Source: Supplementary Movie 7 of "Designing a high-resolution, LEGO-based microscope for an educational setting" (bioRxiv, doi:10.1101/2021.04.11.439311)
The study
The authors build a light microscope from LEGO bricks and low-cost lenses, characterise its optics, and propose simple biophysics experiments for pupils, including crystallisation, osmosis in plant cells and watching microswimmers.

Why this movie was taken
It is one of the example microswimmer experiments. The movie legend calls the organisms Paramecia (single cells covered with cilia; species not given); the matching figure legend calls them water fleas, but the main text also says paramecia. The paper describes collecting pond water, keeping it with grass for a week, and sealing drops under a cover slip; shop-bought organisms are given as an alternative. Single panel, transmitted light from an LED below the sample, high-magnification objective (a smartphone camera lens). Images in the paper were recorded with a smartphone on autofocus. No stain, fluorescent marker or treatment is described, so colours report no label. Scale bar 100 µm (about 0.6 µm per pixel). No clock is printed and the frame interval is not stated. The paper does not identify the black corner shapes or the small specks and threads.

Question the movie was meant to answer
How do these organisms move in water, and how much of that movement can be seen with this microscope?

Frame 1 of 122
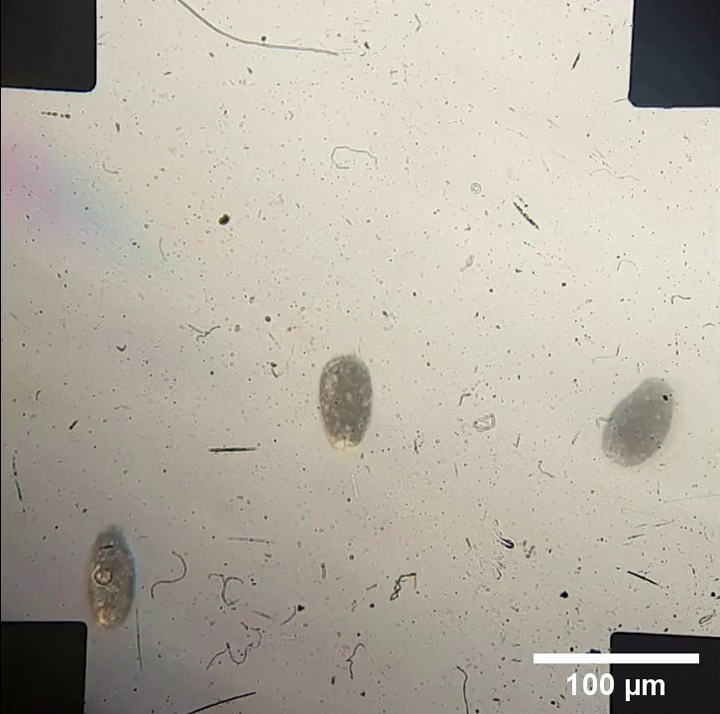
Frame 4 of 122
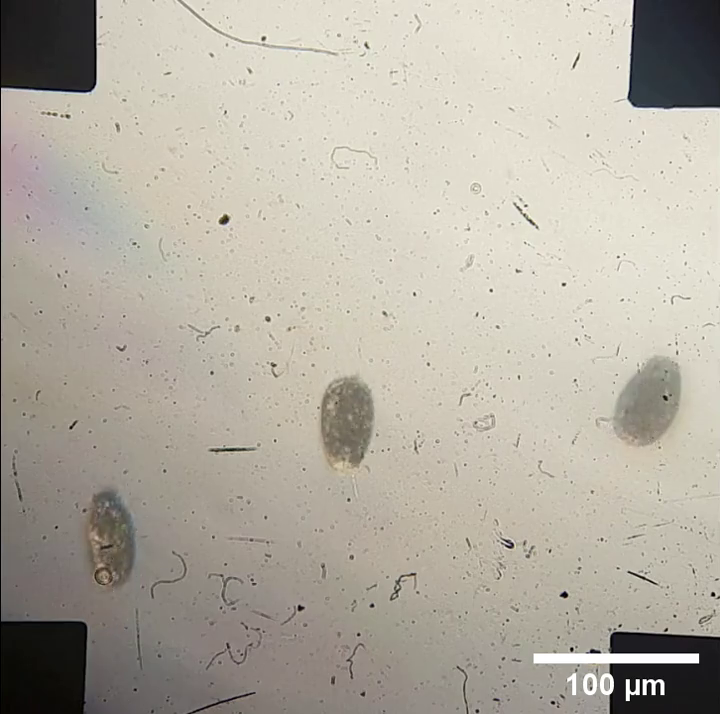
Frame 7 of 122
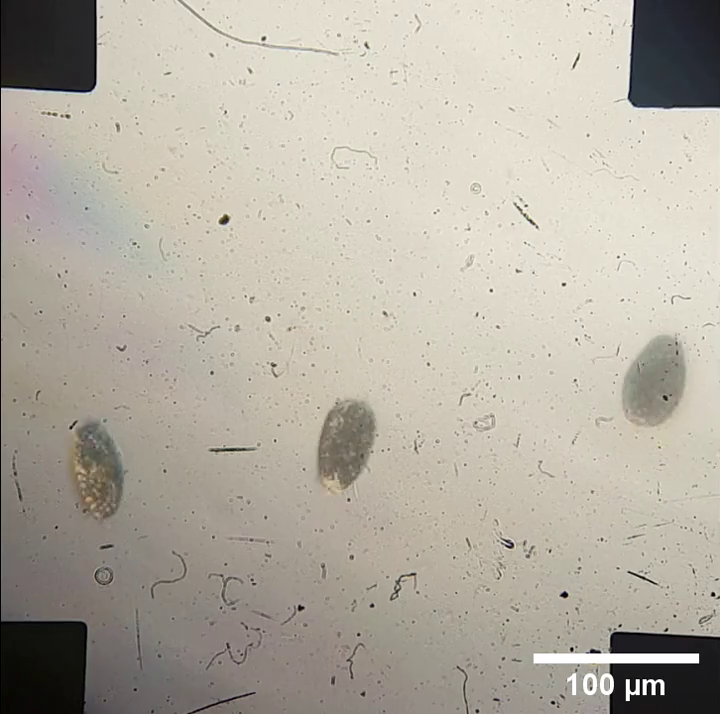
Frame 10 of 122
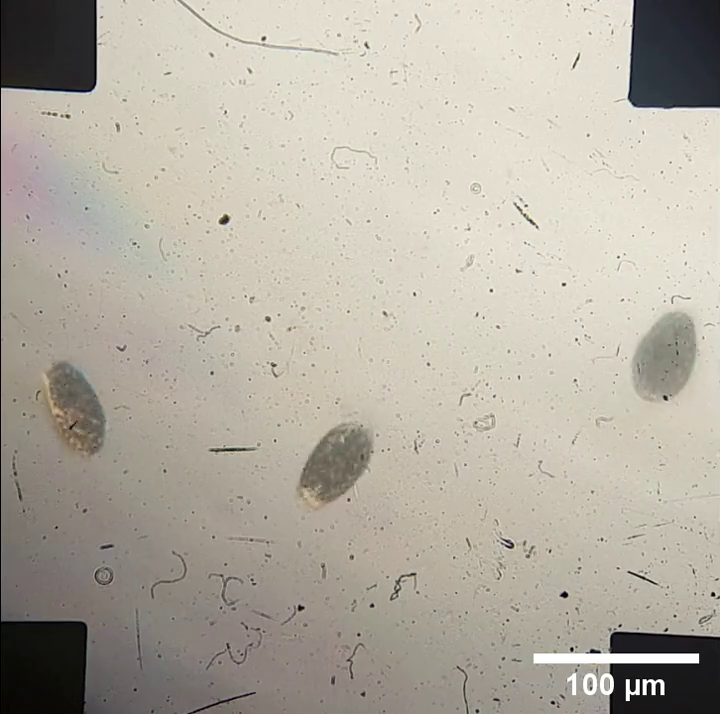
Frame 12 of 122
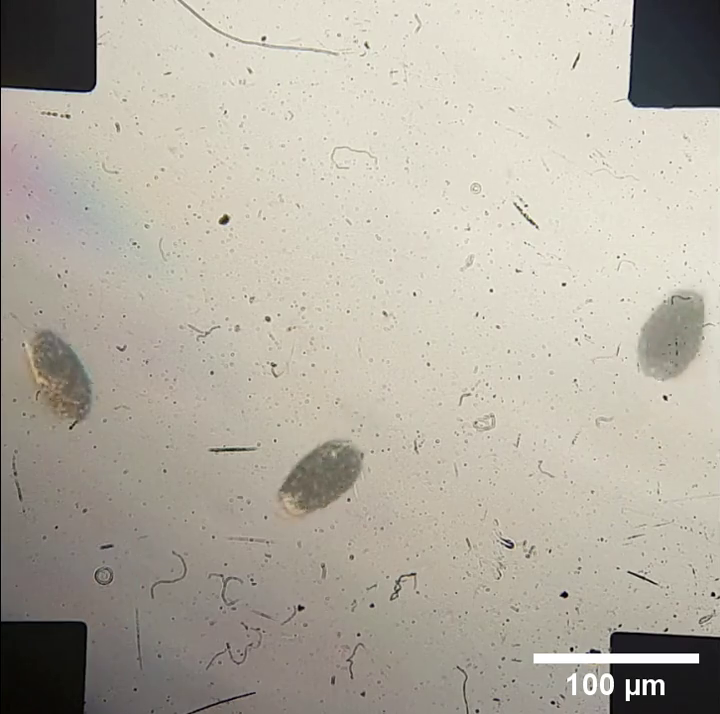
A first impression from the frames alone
The reversed cell runs its curve backwards: left-right bias, curvature and pace appear to survive reversal. Earlier notes took the switch from right turns (forward) to left turns (backing) as evidence against a fixed thrust bias. That reasoning was wrong: if every cilium reverses and the left-right imbalance is kept, rotation must change sign while the path still curves toward the same side of the body. The frames fit this. Going forward, the cell turns about 100-110° over about 130 µm. Backing, it turns about 130° the other way over about 165 µm. Both are near 0.8° per µm, at roughly 5-6 µm per frame. The retreat runs beside the outgoing arc, roughly 20-25 µm inside it, with similar body angles at matching places. At low Reynolds number this is what near-uniform reversal of one asymmetric ciliary coat should give. It is inference that the bias is structural (an asymmetric ciliature, or one face held at the glass). It would mean the cell can reverse thrust and change steering separately. The brief left swing near frames 25-35 and the varying curvature show that the match is only approximate.

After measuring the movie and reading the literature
Backing cell's matching curve is not a rule
One pond ciliate backed away from a neighbour along a curve as tight as its way in, but later in the same backing run it curved the other way, so this single match in one cell does not show a steering bias that survives reversal.

The claim cannot be properly tested here: it needs many timed reversals with the body side visible, and the movie offers one matching pair of arcs in one cell. The test that could be run cleanly, whether curvature keeps its side while direction of travel is unchanged, came out against it.

The movie shows small pond ciliates, about 60 by 37 µm, in a sealed drop. One swims tip-first in an arc, meets a second cell, and backs away. The first reader saw that the retreat curves as tightly as the approach, toward the same side of the body, and proposed that left-right thrust bias survives ciliary reversal.

The observation is accurate. Two tracking methods agree: 0.79°/µm (registration 0.81) over 140 µm going in and the same over 162 µm backing out. Radii are 68 and 63 µm. Reasonable window choices give 0.65-0.81 for both, and 25-µm pieces vary from 0.4 to 1.2.

The same backing run continues to frame 97. Curvature fades after frame 62, changes side at about frame 70, and grows the other way, leaving a net of 0.15°/µm. Ending at frame 62 picks the matching half.

The reversals give weaker evidence. A fixed bias predicts that rotation on screen changes sign when thrust does. Of six direction changes in two cells, four are clear. Within 3-6 frames, rotation keeps its sign in 4 of 4. With 9 frames this is 3 of 4 and with 12 frames 2 of 4, so wider windows partly favour the reader. Two small changes cannot be resolved. In the featured reversal, counter-clockwise swinging began at about frame 28, before translation reversed at about frame 34; a push by the neighbour might explain it. One other reversal is partly hidden by the black corner, and the left cell's two belong to one turn.

The body may also roll: its lopsided outline becomes mirror-reversed at about frames 46-58. Granule tracking could not confirm this. If real, it argues against one face held at the glass, but roll could also rescue a body-fixed bias.

The paper shows the encounter in Fig. 6d and does not describe it. Backing followed by pivoting is the classic avoiding reaction. PMC9946239, the nearest paper, already models thrust sign and turning as separately controlled in Paramecium. What remains new is one curvature comparison in one unidentified ciliate. What is seen is the motion; the ciliary cause is untested.

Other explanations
1. Near-uniform reversal of one asymmetric ciliary coat, bias kept (about 20%). For: 0.79 against 0.79°/µm, same body side; rotation flips at 12-frame windows for central ~34 and left ~16. Against: curvature flips at about frame 70 with no reversal; 4 of 4 clear reversals keep rotation sense at 3-6 frames. Needs pivots excluded and the frame-70 flip explained by roll.

2. Slow roll of a body-fixed bias, one slow turn of a helix in projection (about 30% as a contributor; overlaps both accounts above). For: outline handedness reverses before curvature does. Against: a lag of 10-20 frames, and no direct measure of roll: the granule test recovered a synthetic 6-px shift but real patterns decorrelate within about 3-9 frames.

3. Push or contact by the left cell, close at frames 28-40 (about 10% as main cause). Could produce the frame 28-34 swing and trigger the retreat. If so, the central ~34 reversal is not evidence against the bias. It does not explain curved backing after separation.

4. Stage drift or glass contact (about 5%). Debris stays fixed in the views, so drift is unlikely; distance to the glass is unknown.

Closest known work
Nearest: PMC9946239 (opened in passages). Paramecium avoiding reaction: beating direction is spatially uniform at rest and at full reversal, and turning comes when groups of cilia recover out of step; forward flow 11° and reversed flow 9° to the right, so spiralling left both ways. Same: back, pivot, and separate control of thrust sign and turning. Differs: Paramecium, spiralling swimming, no before/after planar curvature in the passages read.

PMC10206458 (opened in passages): avoiding reactions in quasi-2D pools, defined as backing then reorientation. Same sequence; no retracing comparison in the passages read.

PMC4541324 (opened in passages): Paramecium in thin films backs up, meanders and turns often; no backing curvature in the passages read.

PMC4052044 (opened in passages): long backward swimming in a capillary; no curvature in the passages read.

PMC8531007: abstract only.

What is left as new: one numerical comparison of arcs before and after reversal in one unidentified ciliate. My searches found no published equivalent.

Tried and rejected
Granule correlation for roll: not decisive. Lateral kymographs: suggestive slants only. Tip offset against curvature: r -0.08 (frames 1-96) and 0.16 (36-96), no link; outline skew r 0.42 and 0.58, not trusted because frames are not independent and light is oblique. My first version said all four clear reversals keep rotation sense without limit; a window test narrowed this to 3-6 frames. Central frames after about 101 are partly hidden and carry little weight. Single-frame speeds rejected for uneven spacing. Which end is anterior is inferred from the left cell, fastest bright-tip-first.

